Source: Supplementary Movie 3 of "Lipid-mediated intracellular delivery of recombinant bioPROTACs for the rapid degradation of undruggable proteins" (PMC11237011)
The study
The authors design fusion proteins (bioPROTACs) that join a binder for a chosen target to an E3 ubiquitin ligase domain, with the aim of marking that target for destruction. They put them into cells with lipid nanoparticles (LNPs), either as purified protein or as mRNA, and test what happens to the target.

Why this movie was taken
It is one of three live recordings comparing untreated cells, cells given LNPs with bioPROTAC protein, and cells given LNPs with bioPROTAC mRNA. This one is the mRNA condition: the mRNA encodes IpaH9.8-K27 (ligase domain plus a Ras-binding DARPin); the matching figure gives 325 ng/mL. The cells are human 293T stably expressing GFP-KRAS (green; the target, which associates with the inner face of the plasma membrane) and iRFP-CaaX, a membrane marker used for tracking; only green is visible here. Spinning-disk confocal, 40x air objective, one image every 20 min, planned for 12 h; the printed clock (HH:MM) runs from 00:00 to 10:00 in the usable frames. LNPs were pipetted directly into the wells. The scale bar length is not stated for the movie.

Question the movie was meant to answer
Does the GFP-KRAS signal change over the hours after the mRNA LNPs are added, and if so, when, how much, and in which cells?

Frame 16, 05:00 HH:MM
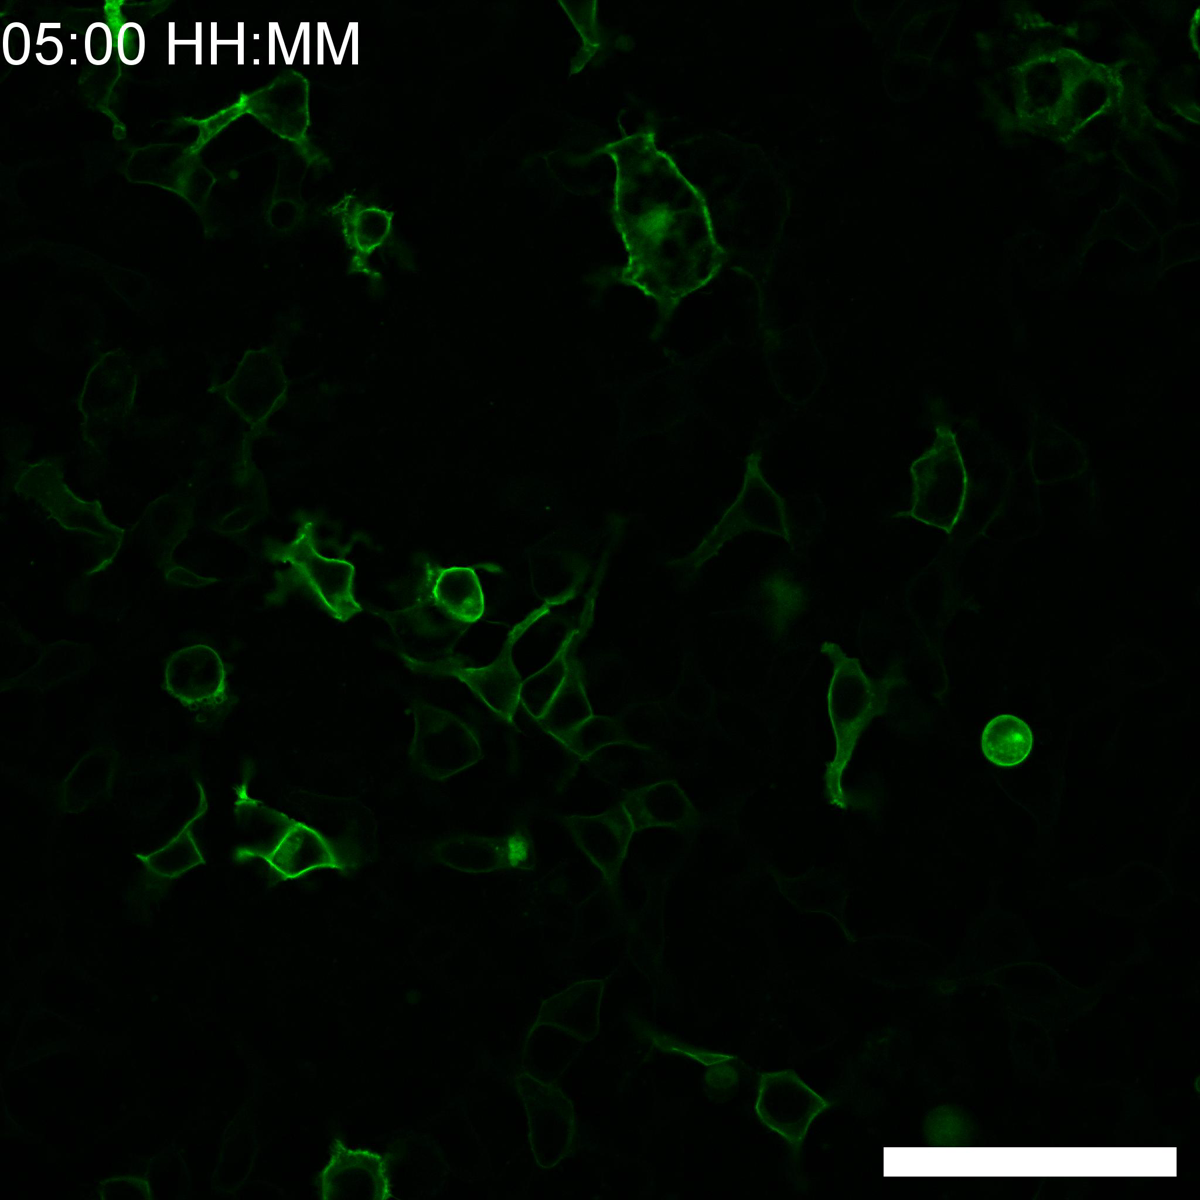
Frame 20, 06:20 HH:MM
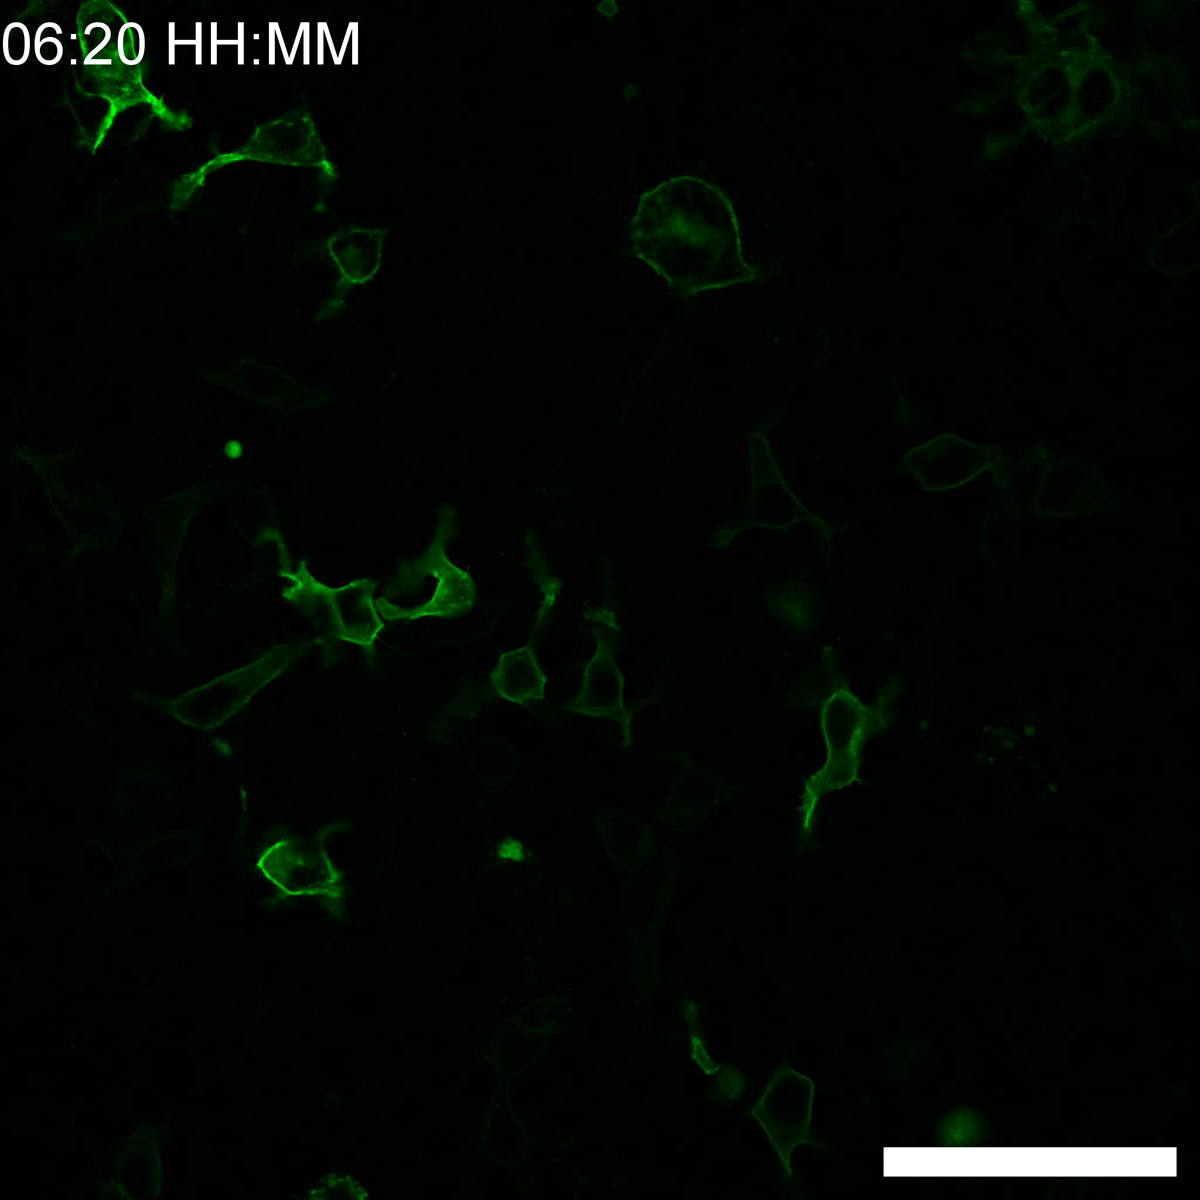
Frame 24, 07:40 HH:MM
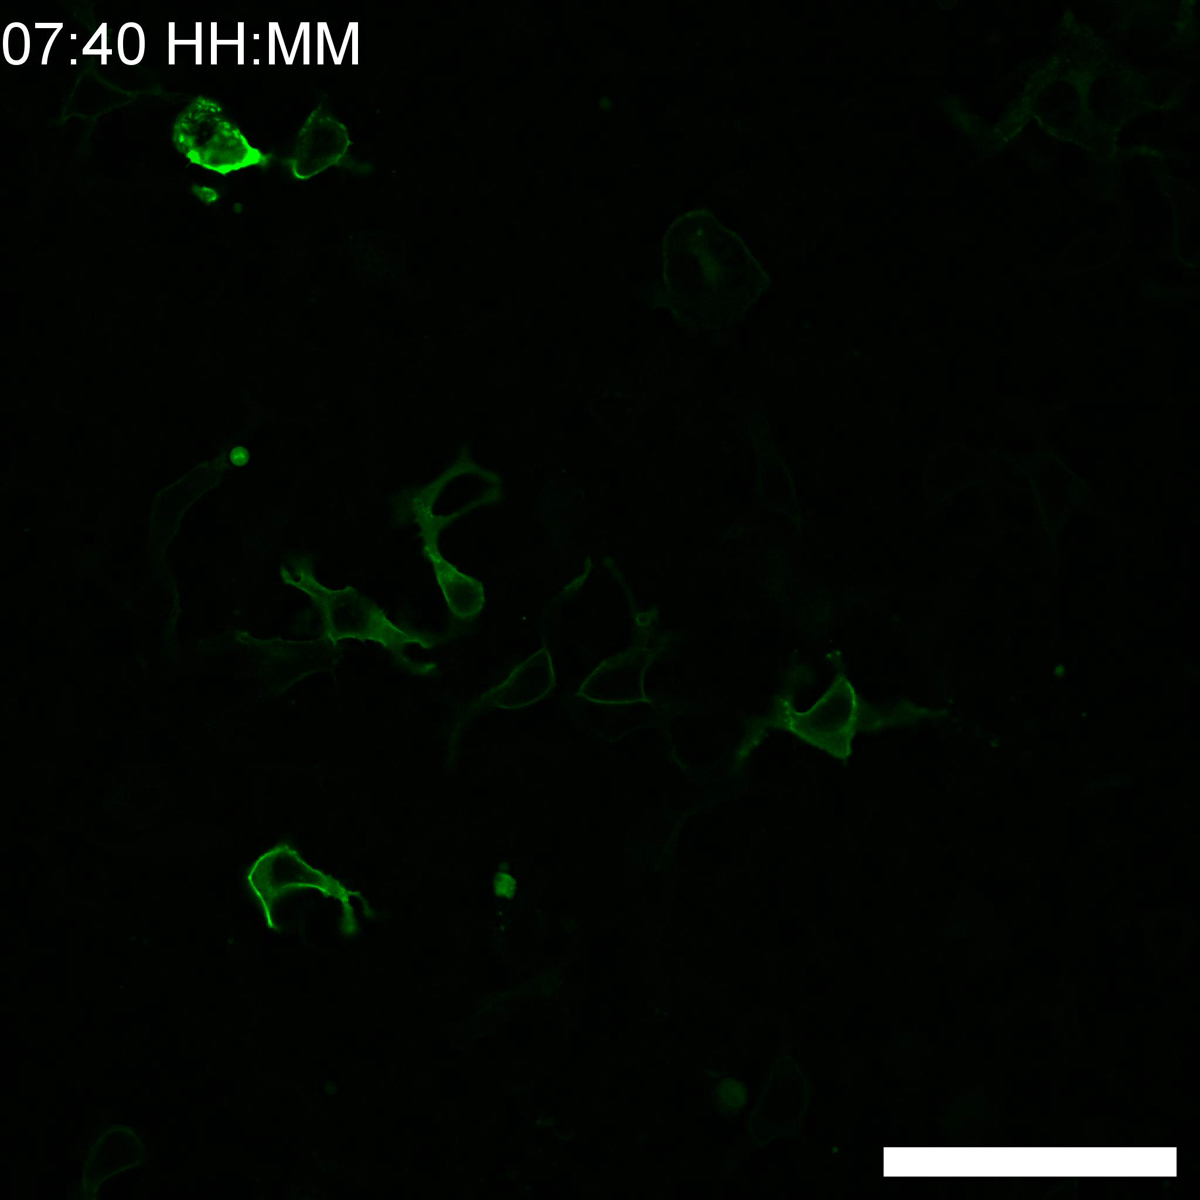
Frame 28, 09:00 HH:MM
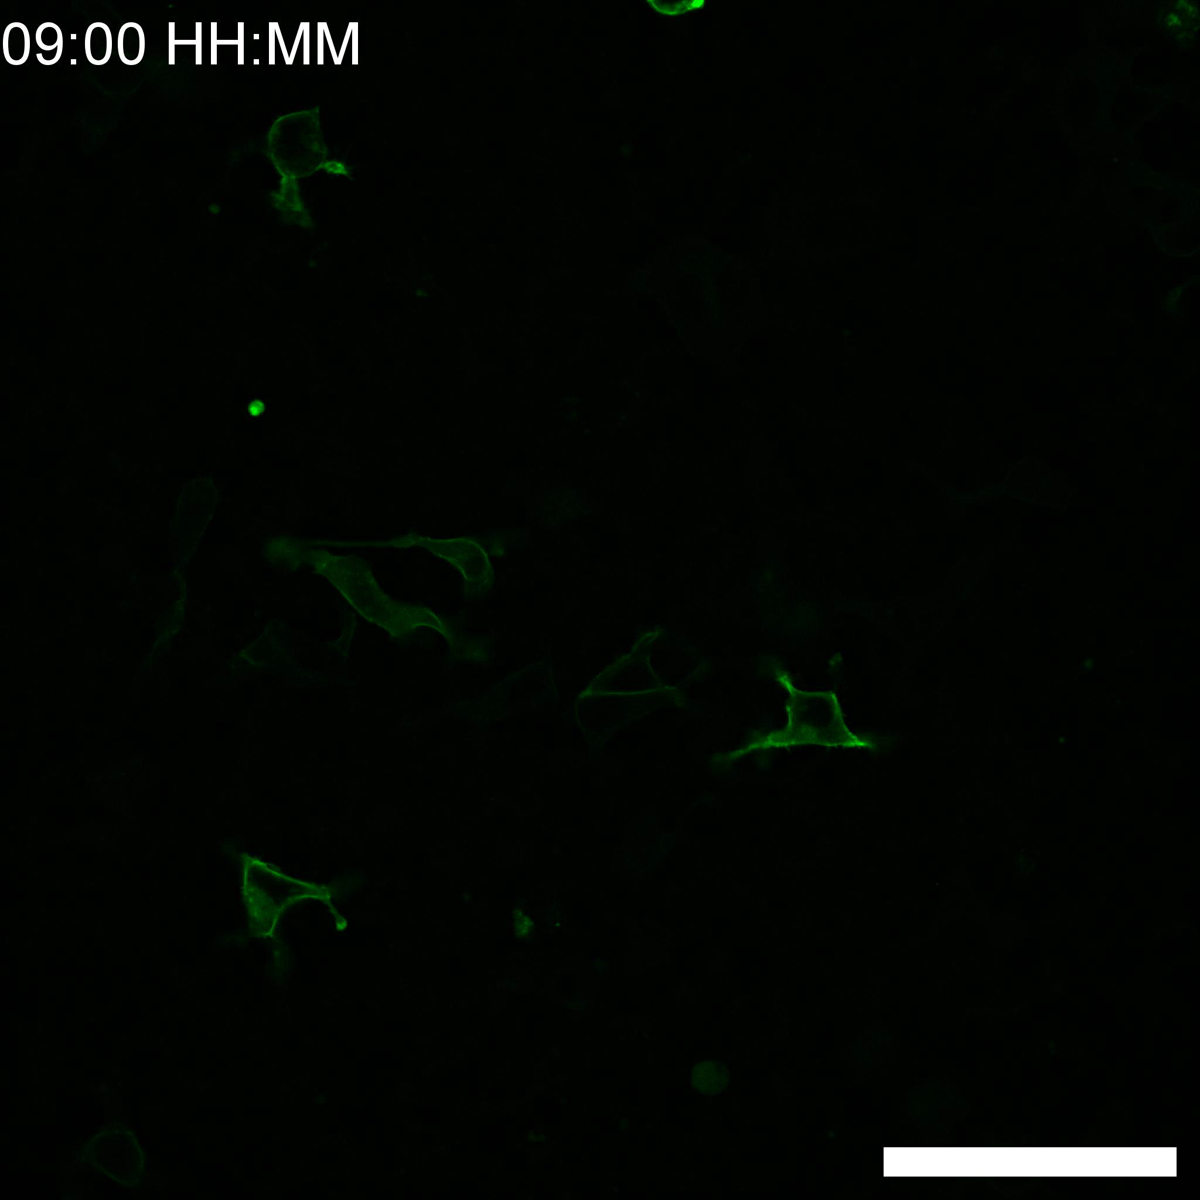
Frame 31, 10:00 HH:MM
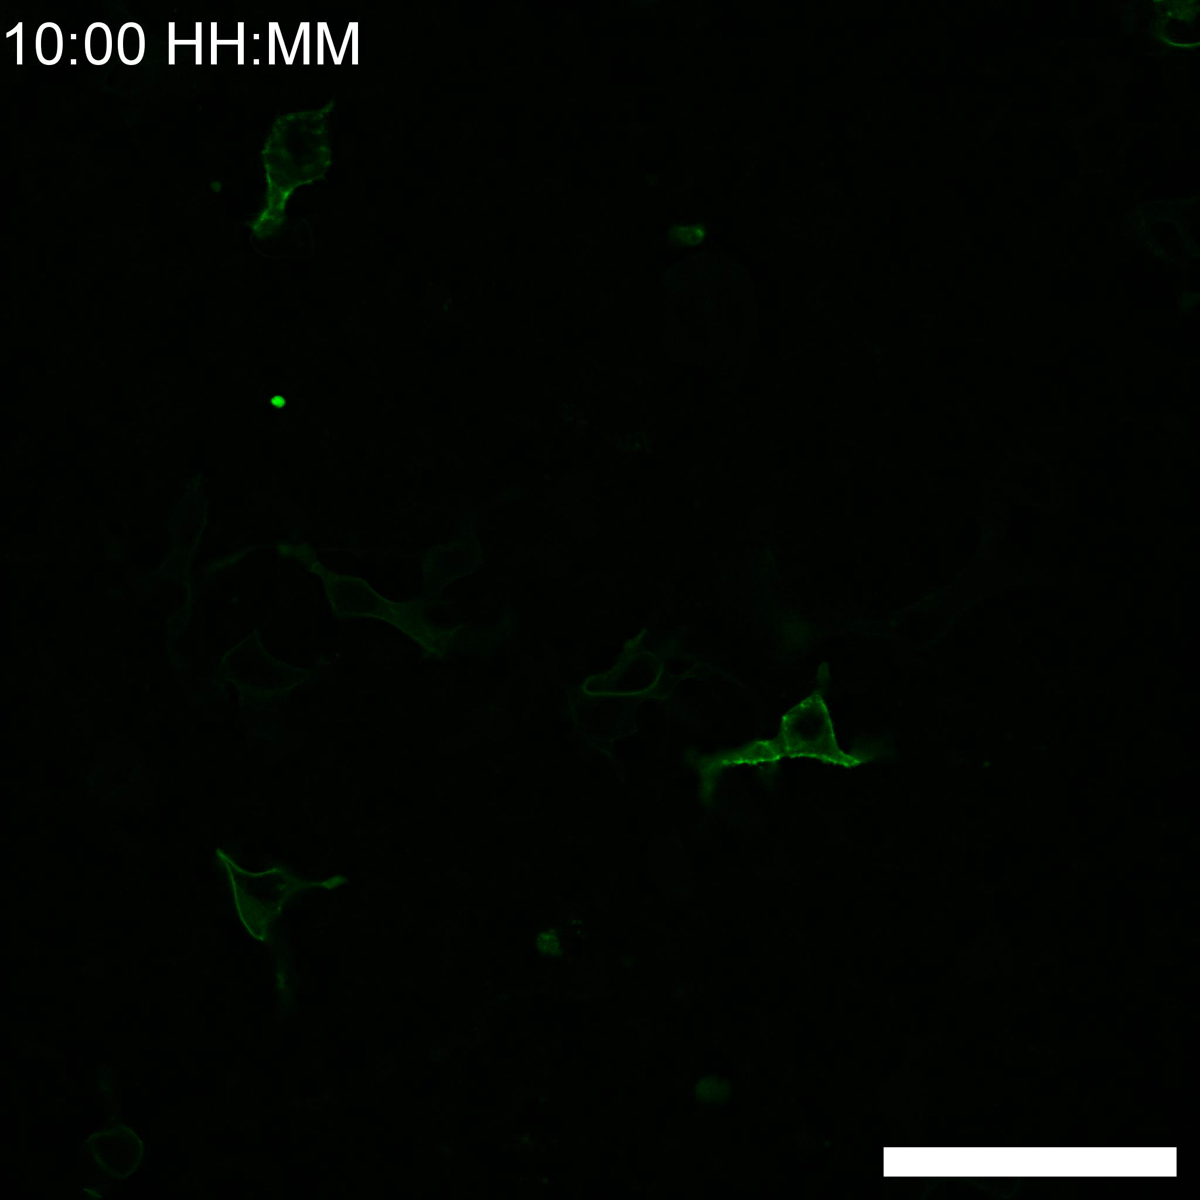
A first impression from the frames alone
Holdout cells switch from a near-plateau to steep loss hours after the sheet, a late onset rather than a slow decay. Seen: while the sheet halves about every 1.5 h, the left-centre pair barely dims between 05:00 and 06:20, then dims at each step until it is a trace at 10:00. The lower-left cell stays bright to 07:40 and then fades. The large upper-middle cell holds to about 05:00 and is nearly gone by 08:40. Known: LNP uptake and endosomal escape vary between cells, and mRNA given in the medium can keep arriving for hours. Inference: each cell seems to cross a threshold at its own time and then clear KRAS at a similar rate. That would fit rare late escape events, ligase slowly exceeding KRAS synthesis, or KRAS resupply being lost. A low dose acting at one constant rate should give shallow slopes instead.

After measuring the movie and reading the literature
Late cells lose KRAS gradually, then faster
After degrader-mRNA particles are added, five tracked cells that keep the green target longer than their neighbours lose it at an increasing fractional rate, hours late or more slowly than the rest, but only one of the five shows a clear pause followed by a drop.

Missing tests come first. Whether a cell clears late because particles escape late, because little mRNA arrives, or because KRAS synthesis competes with ligase cannot be decided here: ligase, mRNA and the iRFP marker are not shown. What can be tested is the shape of loss, and it only partly supports the first reader.

I followed five cells that clear late and one that never does. All five reject a single exponential, even when dim points are dropped to avoid the display floor. Fractional loss speeds up with time, so one constant low-rate process is refuted for these cells. But a pause and then exponential fall is best in just one of five, cell A, which is flat from 4:20 to 6:20 after losing about a third earlier. B, LL, UM and C1 fit a straight line or smooth acceleration. B does not plateau between 5:00 and 6:20, and the upper-middle cell is down 41% by 5:00.

The sheet speeds up too, from 0.05 to 0.66 per hour. Compared with it, B, UM and C1 look like delayed copies, LL like a slower one, and A is undecided. The claimed common rate is not shown: fitted rates span 0.24-0.50 per hour, and terminal steepness depends on black level.

Untreated cells keep their field-level signal, excluding bleaching. In the protein movie, three of four holdouts followed stayed or rose, but one fell from 65 to 13 between 5:00 and 9:00. Late fading is therefore not unique to mRNA. One mRNA holdout never cleared.

The most economical reading is gradual ligase build-up with unequal dose and start time between cells. The source paper lends indirect support: washout at 4 h blunts later loss at low mRNA dose (Fig. 6G), and loss at 8 h is dose-dependent (Supp. Fig. 9). Saturated degradation remains possible, since lines fit LL and UM best, though brightness only weakly predicts half-time across 136 tiles.

The paper plots means (Fig. 6F, Supp. Fig. 10), and I found no single-cell timing in what I read. The nearest paper opened, on siRNA, already shows cell-specific release and dose-dependent reporter loss. What remains is a modest description of five cells in a new setting. To settle delay against rate: track all cells by iRFP, take z-stacks, and co-deliver a translation reporter.

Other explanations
1. Discrete switch: each cell near-unaffected until a late escape event, then a common clearance rate (first reader). For: A (1 of 5) prefers delay-exponential, and shift beats stretch in B, UM, C1 (3 of 5). Against: 4 of 5 need no switch; LL prefers stretch; A, LL and UM had already dimmed; fitted rates differ about two-fold (0.24-0.50/h). The needed test, release or translation timing per cell, cannot be run. About 18%.

2. Saturated (zero-order) degradation, a fixed amount lost per hour. For: a line to zero is best in 2 of 5 (LL, UM). Against: A, B and C1 prefer other shapes; across 136 tiles brightness only weakly predicts half-time (rho 0.22, p 0.011), and dim tiles lose fewer units per hour. Tiles mix cells, so this is not decisive. About 12%.

3. Imaging or display artefact. For: black level steepens the last decade, and shape changes cause jumps (LL integrated 231 to 299 in 20 min). Against: exponential still rejected after dropping the lowest points (5 of 5), and no bleaching in Movie 1. About 5%.

4. Loss of KRAS resupply. Not testable here. Null and binder-only controls rise over 12 h, but these are protein LNPs, not mRNA. About 5%.

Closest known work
Nearest opened: PMC9968291 (passages). Single-cell siRNA release in HeLa: sudden release events of variable size, with speed, depth and duration of eGFP knockdown set by cytosolic dose. Same: cell-specific, dose-dependent loss of a GFP reporter after lipid delivery. Differs: siRNA, release measured directly.

PMC6145106 (passages opened): single-cell mRNA expression beginning 1 h after lipid-PLGA particles and rising over 4 h; uptake did not separate expressing from non-expressing cells. Differs: reporter gain.

PMC12217163 (passages opened): variable, inefficient endosomal release of siRNA and mRNA LNPs. Differs: no target loss by a ligase.

PMC10876204 (mRNA PROTACs) and PMC10625600 (TRIM21 bioPROTAC): abstracts only.

PMC11237011 (source, opened): averages.

What is left as new: the shape of late loss in five individual cells under degrader mRNA, a small descriptive addition.

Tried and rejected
- Single exponential loss from about 3 h: rejected in 5 of 5.
- Universal switch: fails in 4 of 5.
- Universal shift or universal stretch: neither holds (3, 1, 1 undecided).
- Late clearing as mRNA-only, in my first draft: withdrawn, since 1 of 4 protein holdouts clears late.
- Common final rate: not shown.
- Brightness alone setting timing: weak.
- Bleaching, saturation, rescaling: no sign.
- Not possible here: iRFP normalisation, z-stack volume, ligase reporter, escape timing.

